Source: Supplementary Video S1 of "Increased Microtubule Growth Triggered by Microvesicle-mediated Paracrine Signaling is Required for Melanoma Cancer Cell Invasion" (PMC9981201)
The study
The authors compare human melanoma cell lines previously described as invasive or noninvasive. They measure how fast microtubules grow in living interphase cells, count centrosomes, and test how cells invade a 3D gel.

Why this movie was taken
It is an example of the recordings used to measure microtubule growth rates. It shows one living interphase melanoma cell expressing EB3-GFP (green), a fluorescent end-binding protein that marks the plus tips of microtubules while they are growing. The caption does not say which cell line is shown, or whether it was treated. Cells were filmed at 37°C, 48 h after transfection with the EB3 plasmid, as z-stacks with 0.4 µm spacing; whether the movie shows a projection or one plane is not stated. Single panel, 16 frames, one every 2 s for 30 s; clock at lower left. Scale bar 5 µm.

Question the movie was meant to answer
Where in an interphase melanoma cell is EB3-GFP signal found, and how does it move or change over half a minute?

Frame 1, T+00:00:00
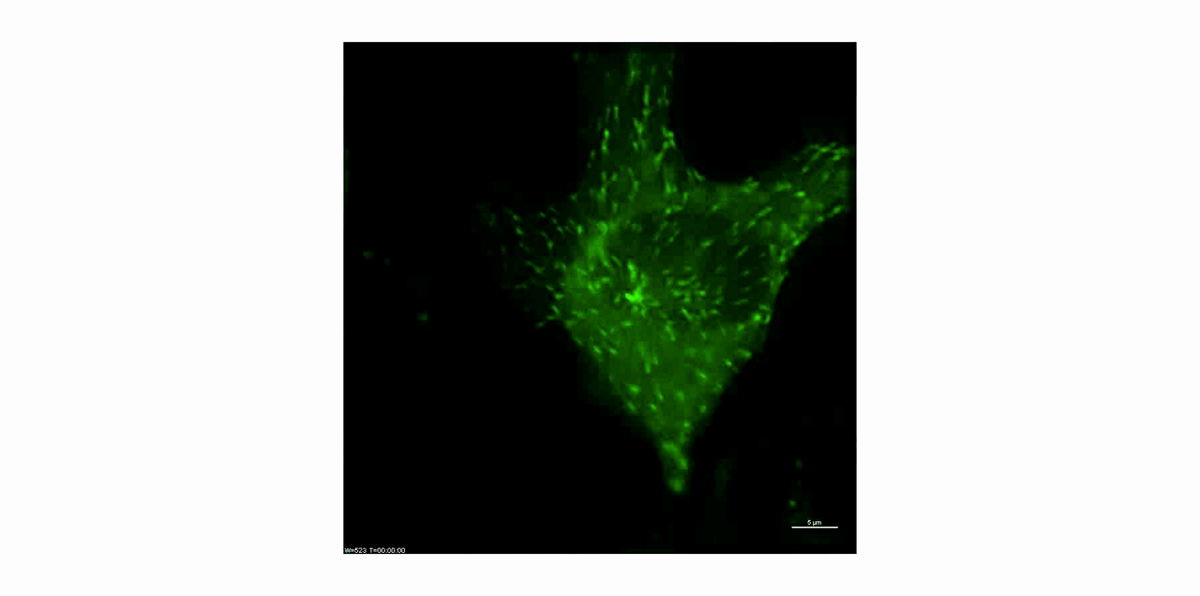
This melanoma cell is in interphase and has a large population of microtubules growing at once, many apparently organised around one centre beside the nucleus. Microtubules are polar tubes of αβ-tubulin. Their minus ends are often anchored at the centrosome, while their plus ends add GTP-tubulin, pause or abruptly shrink. EB3 recognises the young, not yet fully hydrolysed lattice behind a growing plus end and exchanges there within a second or so. Each EB3-GFP comet therefore marks growth, while paused or shrinking microtubules go unseen, and the diffuse cytoplasmic haze is unbound EB3-GFP.

The brightest cluster, with short comets splayed around it, is probably the centrosome, where many new plus ends start out close together. The dim oval next to it is probably the nucleus, which largely lacks soluble EB3-GFP; comets overlying it would belong to microtubules passing above or below. Comets also fill the thin margin and the arms, where they align with the long axis, so growing ends already reach the periphery.

One frame cannot give direction or speed. The series will test whether comets travel outward, and how fast; from other mammalian cells I would expect roughly 0.2–0.4 µm/s, or 0.4–0.8 µm between frames.

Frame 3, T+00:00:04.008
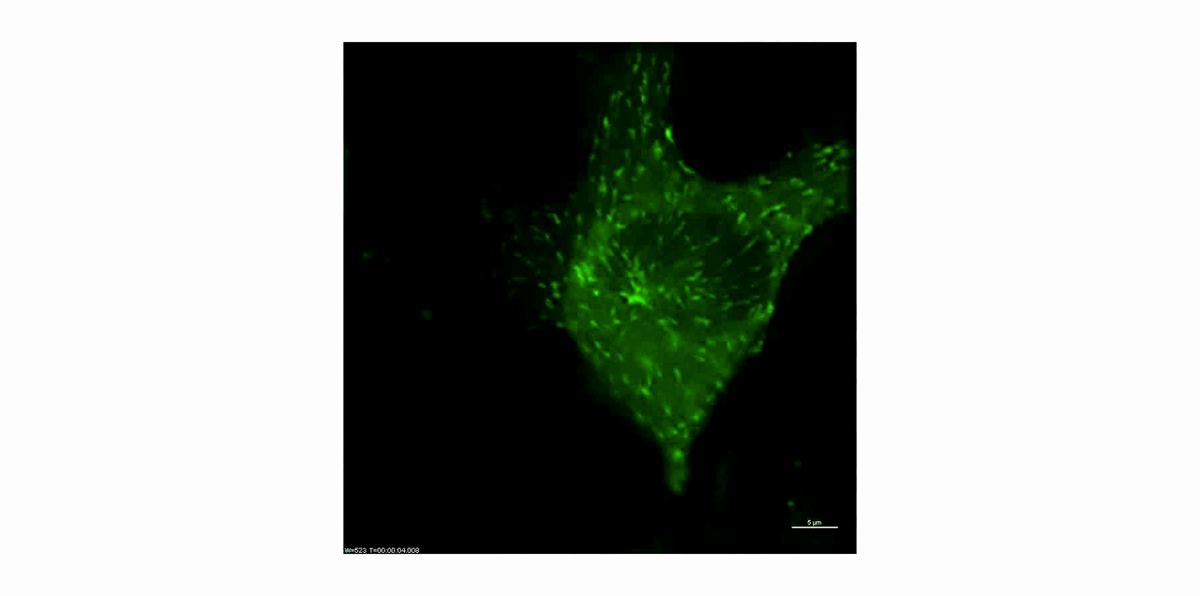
The cell's microtubule ends are already growing outward, away from one centre, while the array's overall layout holds. Within 4 s the comet pattern has shifted everywhere, yet the outline, the arms and the bright cluster stay in place to within about a micrometre. Much of this change is the same comets stepping forward: over the nucleus, about nine in ten comet steps lead away from the cluster, typically by about 0.5 µm in 2 s, or 0.27 µm/s. That is expected if plus ends elongate by tubulin addition and EB3-GFP keeps rebinding at each new tip, leaving the older lattice behind; the comets move because growth moves, not because EB3 is carried along.

The stationary cluster, with comets splayed around it and growth directed away from it, strengthens its reading as the centrosome. Immediately beside it the comets are too crowded to follow one by one.

A second patch of comets has brightened at the cell's edge on the side of the centrosome away from the nucleus. It could be ends crowding together by chance, or non-centrosomal nucleation, for example at Golgi membranes; whether it persists will help decide.

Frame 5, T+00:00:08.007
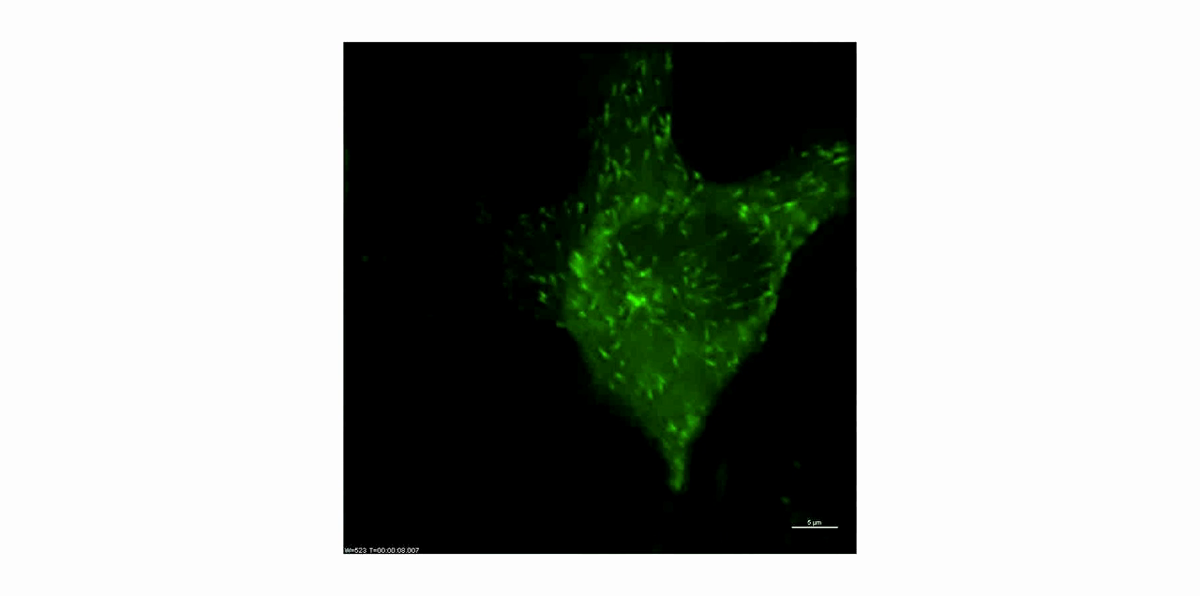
The centrosome's microtubules keep growing outward across the cell. The bright cluster beside the nucleus stays in place while the outline of the comets around it changes, from a compact spot at 6 s to a splayed one at 8 s. Growing ends cannot back up into their organiser, so such a change reflects which ends happen to lie close to it, as expected if those leaving are continually replaced.

Over the nucleus, the streaks still point away from the cluster and move that way at about 0.24 µm/s. They have become sparser near the nuclear edge closest to the side arm. Some of the earlier comets can be followed across that edge toward the arm, so growth past the nucleus explains at least part of the thinning; others may have paused or shrunk, since EB3 leaves within seconds. In the arms comets also run outward: along the inner edge of one, a bright comet advances about 0.7 µm in one 2 s step, roughly 0.35 µm/s.

The second patch persists, so brief chance crowding is less likely. It lies in a brighter cytoplasmic band, so either local nucleation or simply thicker cytoplasm with more overlapping comets could explain it.

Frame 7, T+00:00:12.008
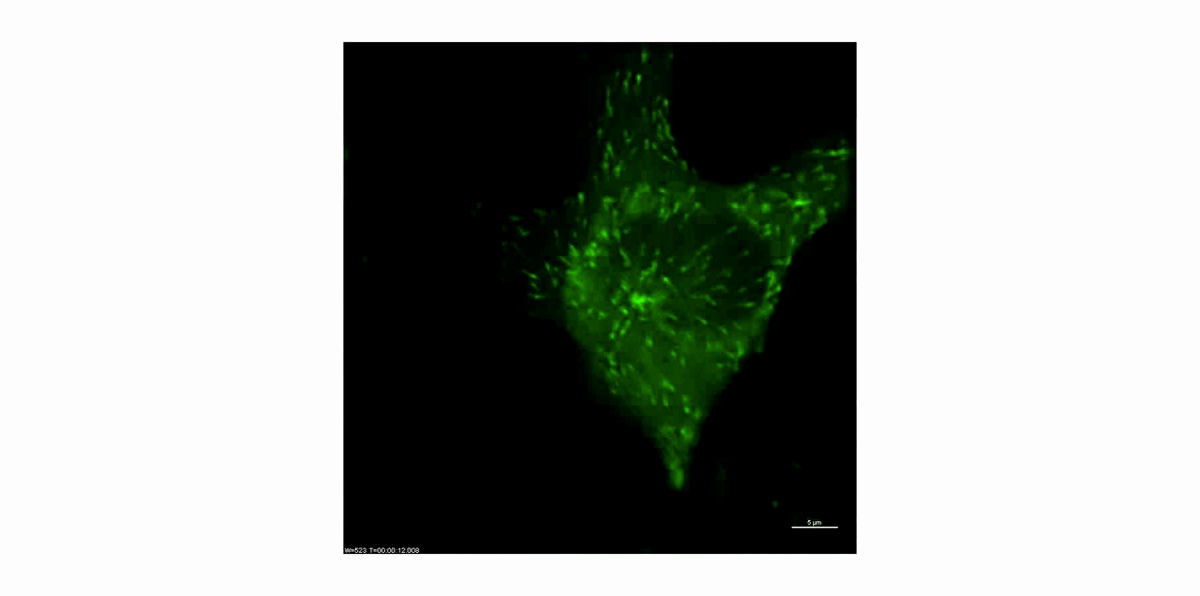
The centrosome is now feeding a fuller radial array, with growing plus ends leaving it in nearly every direction. The bright cluster has not moved. The streaks over the nucleus form a denser fan reaching several micrometres from it, while on the opposite side a pair of short parallel comets also points away. This two-sided pattern fits one dominant organiser better than many scattered sites.

Growth also follows the cell's shape. Beside the far edge of the nucleus, comets run parallel to the cell margin, and near the end of the side arm they line up almost end to end along its axis. Microtubules reaching the edge are probably bending along the cortex or growing beside existing ones, though comets overlapping by chance would look similar.

The second patch has lost its compact bright core, leaving haze and short comets. That weakens the case for a steady nucleation site there; passing comets in thicker cytoplasm now seem likelier, though intermittent nucleation remains possible.

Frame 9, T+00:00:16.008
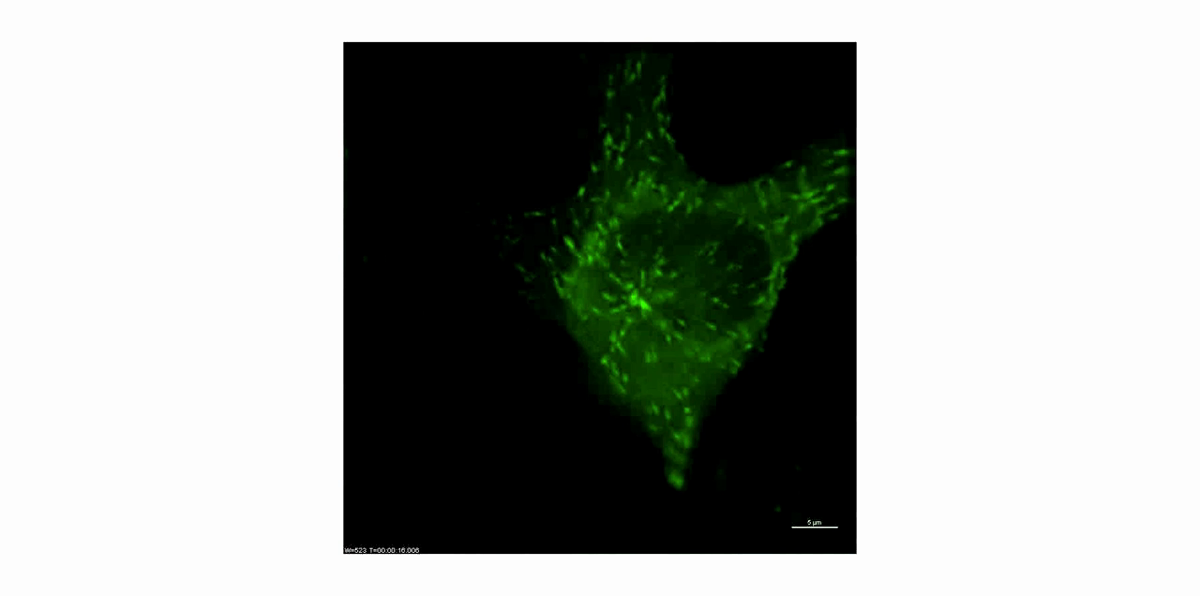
The centrosome appears to have released a fresh set of microtubules, while those started earlier have grown farther out or stopped. Its cluster stays put, tightening to a compact spot by 14 s and then opening into a star of short comets within about 4 µm. Over the nucleus, comets have become few between this inner star and the streaks nearer the far nuclear edge, leaving a gap centred about 7 µm out. Uneven nucleation or release could leave such a gap, but so could pauses, shrinkage, or ends leaving the imaged depth; one cycle does not establish pulsing.

In the side arm, the mixed orientations have given way to several comets lying parallel to its axis, probably because the narrow arm and existing microtubules guide growing ends.

The second patch continues to fade. A bright spot that flares beside it at 14 s lies more than 1 µm from the patch's earlier core, so it is more likely passing comets than the same site switching back on. Comets at the adjoining edge point away from the centrosome, favouring passing centrosomal microtubules over a steady local nucleation site.

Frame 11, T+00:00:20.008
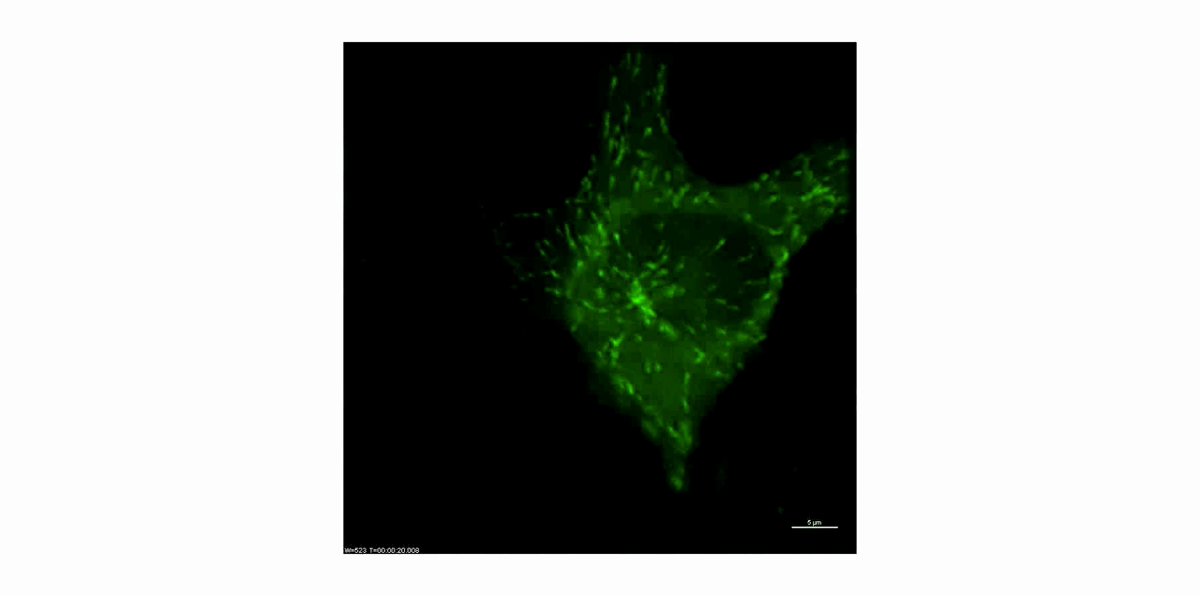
The microtubules that opened around the centrosome are growing outward over the nucleus. At 16 s the dense part of this fan ends about 5.5 µm from the cluster; by 20 s it reaches a little over 6 µm. This front advances at roughly 0.2 µm/s, close to the 0.2–0.25 µm/s at which single comets over the nucleus step outward, so it is probably the combined growth of many ends. Comets crowd thickly 3–5 µm out and at the centre, so nucleation or release there appears to continue.

Ahead of the fan the gap over the nucleus has itself moved outward, as expected if a stretch with few growing ends travels with growth. One clear comet just beyond it moves away from the centrosome. Beside the far nuclear edge, a curved streak bends toward the side arm, probably a microtubule deflected by the nucleus or guided by existing ones.

In the side arm, several comets now form a bright, elongated cluster. It has been moving outward along the arm as a group at about 0.3 µm/s, so it is a convoy of growing ends sharing a route rather than a nucleation site; a few other comets cross it at an angle.

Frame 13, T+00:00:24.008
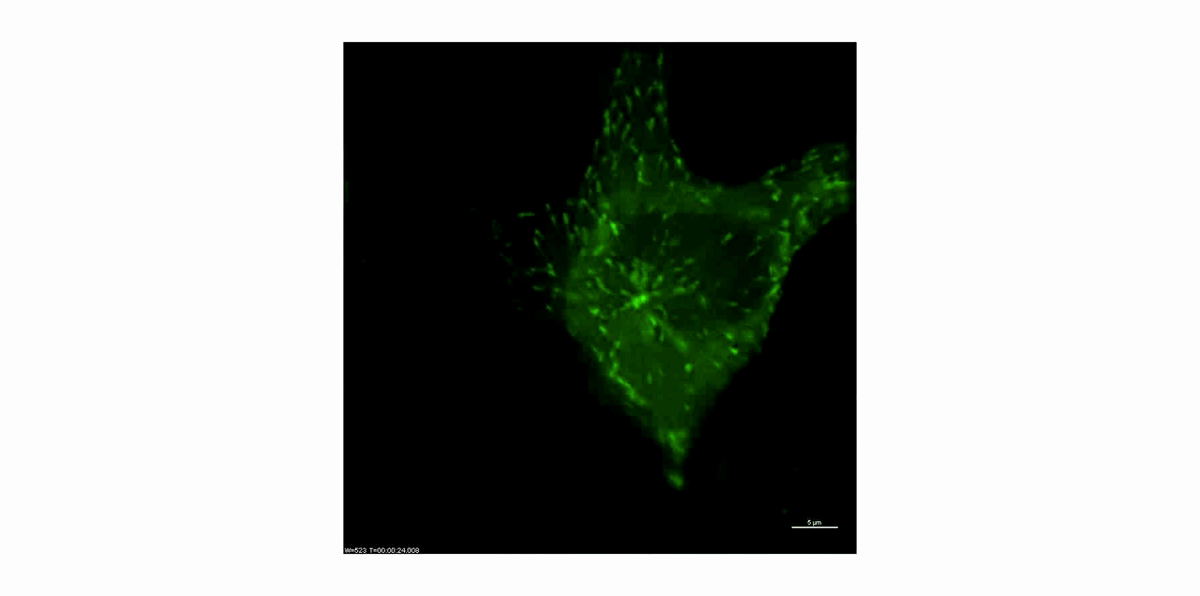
The centrosome keeps sending growing microtubules outward. Its cluster is compact at both 22 and 24 s, and by 24 s a clear star of comets surrounds it. The fan over the nucleus is spreading rather than vanishing: its front now lies about 7.5 µm from the cluster, while the sparse zone ahead has moved out to about 9–10 µm. Single ends show the same motion. Two isolated comets over the far half of the nucleus move about 1.0 and 1.2 µm away from the centrosome in 4 s, roughly 0.25 and 0.3 µm/s in projection. This directly supports outward plus-end growth.

Along the margin between the centrosome and the narrow tail, comets form a line about 5 µm long, parallel to the edge and well apart from the earlier second patch, which has faded. The line is too long for one typical comet, so several ends are probably following the cortex or a shared bundle toward the tail. Within the tail, the signal between its bright base and a spot at its end has nearly disappeared, perhaps because few ends remain there or the tail has thinned.

The side arm's cluster has moved farther outward and spread, as expected of ends growing at slightly different speeds.

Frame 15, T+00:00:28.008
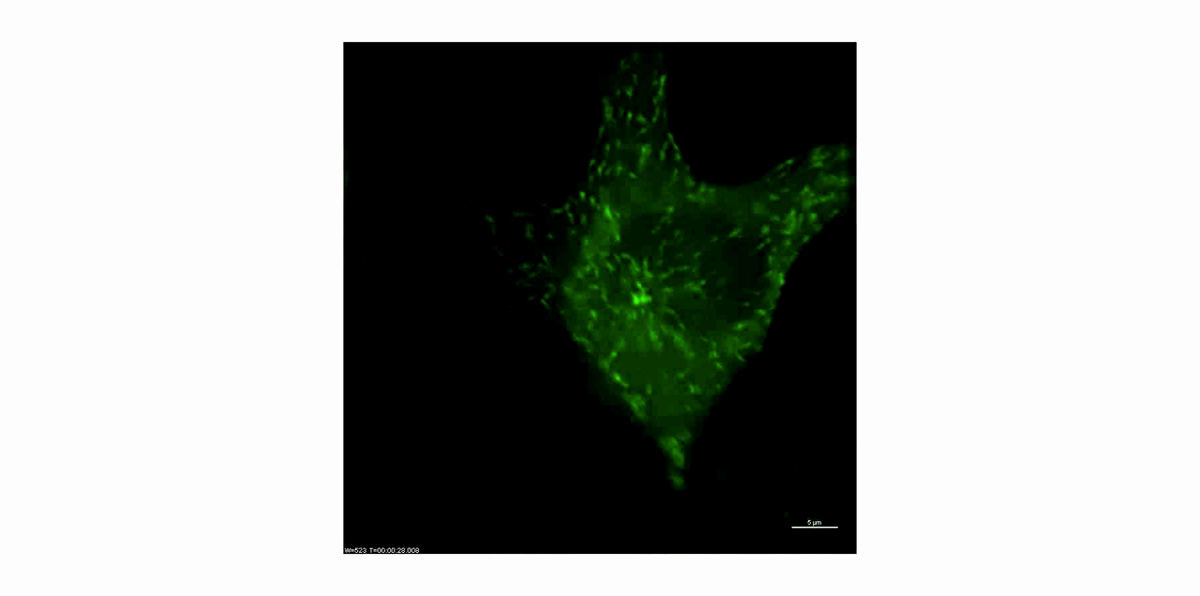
The centrosome keeps its array renewed, while ends released earlier continue outward instead of dying out near it. Its bright cluster stays in place and compact, and comets of the 24 s star now lie farther out or curve away. The front of the fan over the nucleus has reached about 8 µm, so it does move as a broad front, though separate ends within it start, stop and overtake one another.

The two isolated comets over the far half of the nucleus can still be followed. Between 24 and 28 s they advance about 0.9 and 1.1 µm directly away from the centrosome, roughly 0.2 and 0.3 µm/s in projection, each in two similar steps. That suggests fairly steady tubulin addition at each end, with a real or tilt-related difference between them.

The long line along the margin toward the tail breaks into separate comets, supporting several ends sharing a path over one long comet. Comets along the side arm's inner edge again follow its margin, so guidance there recurs without being permanent.

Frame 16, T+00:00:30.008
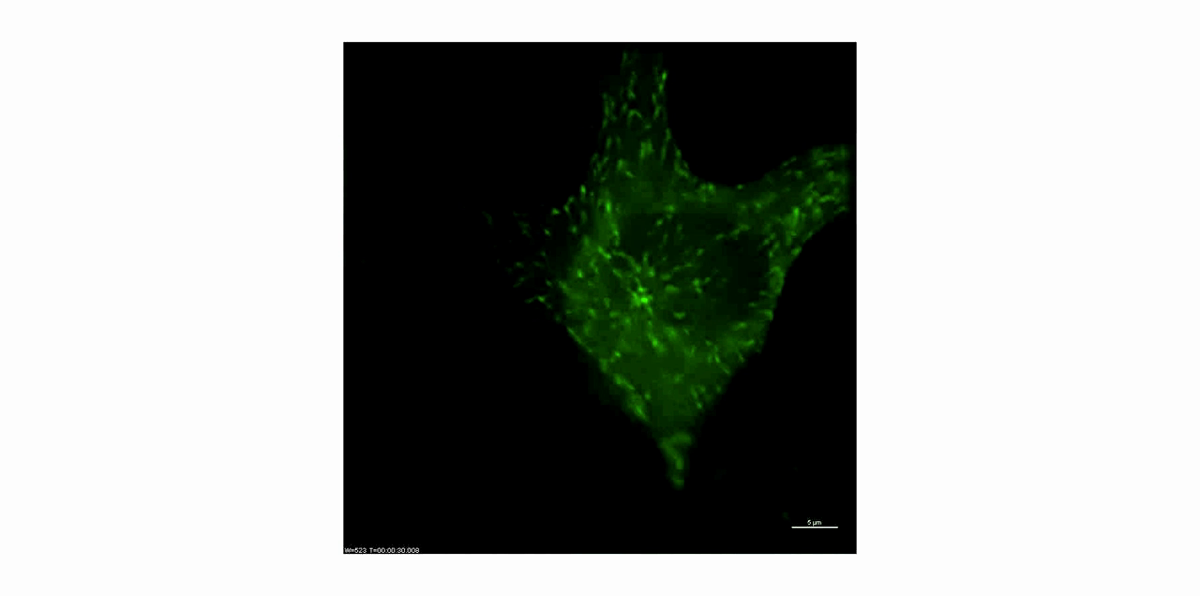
The centrosome is still sending out growing microtubules as the recording ends. Its cluster has stayed within about 1 µm. On the side toward the tail, the chain of streaks along the nuclear border breaks into scattered comets, as expected if some ends grow on and others pause, shrink or leave the imaged depth. On the opposite side, a curved row of comets keeps nearly the same path, so successive ends are probably following a shared track or a bent bundle. A thin line of comets now hugs the edge beyond the centrosome, so guidance along the margin recurs.

Over the half minute, EB3-GFP marks one dominant, nearly fixed organiser and growing ends throughout the cell, several of which can be followed for more than 15 s. About 200 comets followed for at least 8 s move at a median of 0.27 µm/s, half of them between 0.23 and 0.32, and nearly nine in ten go outward, across the nucleus, into both arms and into the thin margin. That is close to the 19 µm/min (0.32 µm/s) reported for EB1-GFP in U2OS cells (PMC4074188). The cluster could also hide closely spaced centrosomes, so EB3 alone cannot count them.

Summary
This interphase melanoma cell keeps a stable microtubule layout while its plus ends grow outward from one centre. Plus ends elongate by adding tubulin, and EB3-GFP binds the young lattice behind each tip, exchanging there as the tip advances. When an end pauses or shrinks its comet disappears, so the movie shows growth, not the whole network.

One bright focus beside the nucleus, probably the centrosome, stays within about 1 µm from 0 to 30 s. Nearly nine in ten of the comets that can be followed move away from it, over the nucleus, into both arms and into the thin margin, at a median of 0.27 µm/s. A dense fan over the nucleus, about 5.5 µm out at 16 s, reaches about 8 µm by 28 s, with a sparse zone moving out ahead of it. Two isolated comets over the nucleus keep growing steadily at 0.2–0.3 µm/s between 20 and 28 s.

Farther out, comets align with the arms and margin, including a group travelling together along the side arm from about 8 to 24 s and a line about 5 µm long on the margin toward the tail at 24 s. A separate bright patch at the edge beside the centrosome, strongest at 6–8 s, faded, so steady nucleation there is unlikely.

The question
The movie largely answers this for one cell. EB3-GFP lies in short comets throughout the cytoplasm, arms and thin margin, is concentrated at one perinuclear focus, and forms a diffuse soluble pool that is weaker over the nucleus. The comets move mainly outward: about 200 followed for at least 8 s have a median speed of 0.27 µm/s, half of them between 0.23 and 0.32. Scrambling the frame order leaves at most about a tenth as many such tracks, so most are real. A few appear to turn inward; some may be linking errors. Tilt and unknown projection make the speeds lower limits, and crowding within about 4 µm of the focus prevents counting of departures. The overall signal falls by about a third, probably by photobleaching, so late dimming alone does not mean less growth. Invasiveness and centrosome number cannot be judged.

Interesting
1. Over the nucleus, a zone with few comets moves from about 7 µm to 10 µm from the focus between 16 and 26 s, near the speed of growth. A lull in release on that side several seconds earlier might cause it, but pauses or ends leaving the imaged depth could too; low to moderate confidence. Faster volumetric imaging with a centrosome marker could test whether departures cluster more than chance predicts.

2. Several comets share routes: the group moving along the side arm, the line on the margin and a curved path near the centrosome. Existing microtubules, actin or cortical linkers might guide them; moderate confidence in shared routes, low in mechanism. Co-imaging tubulin and actin, then perturbing actin or spectraplakins such as ACF7, would help separate these.

3. The narrow tail changes: a bright spot at its end and a cluster at its base remain, but the signal between them falls sharply by 24 s, beyond the general dimming, while the end shortens by only about half a micrometre. Fewer growing ends, thinning or early retraction could explain it; low confidence. A soluble volume marker would separate thinning from loss of growing ends, and paxillin imaging over minutes would test a link to adhesions.

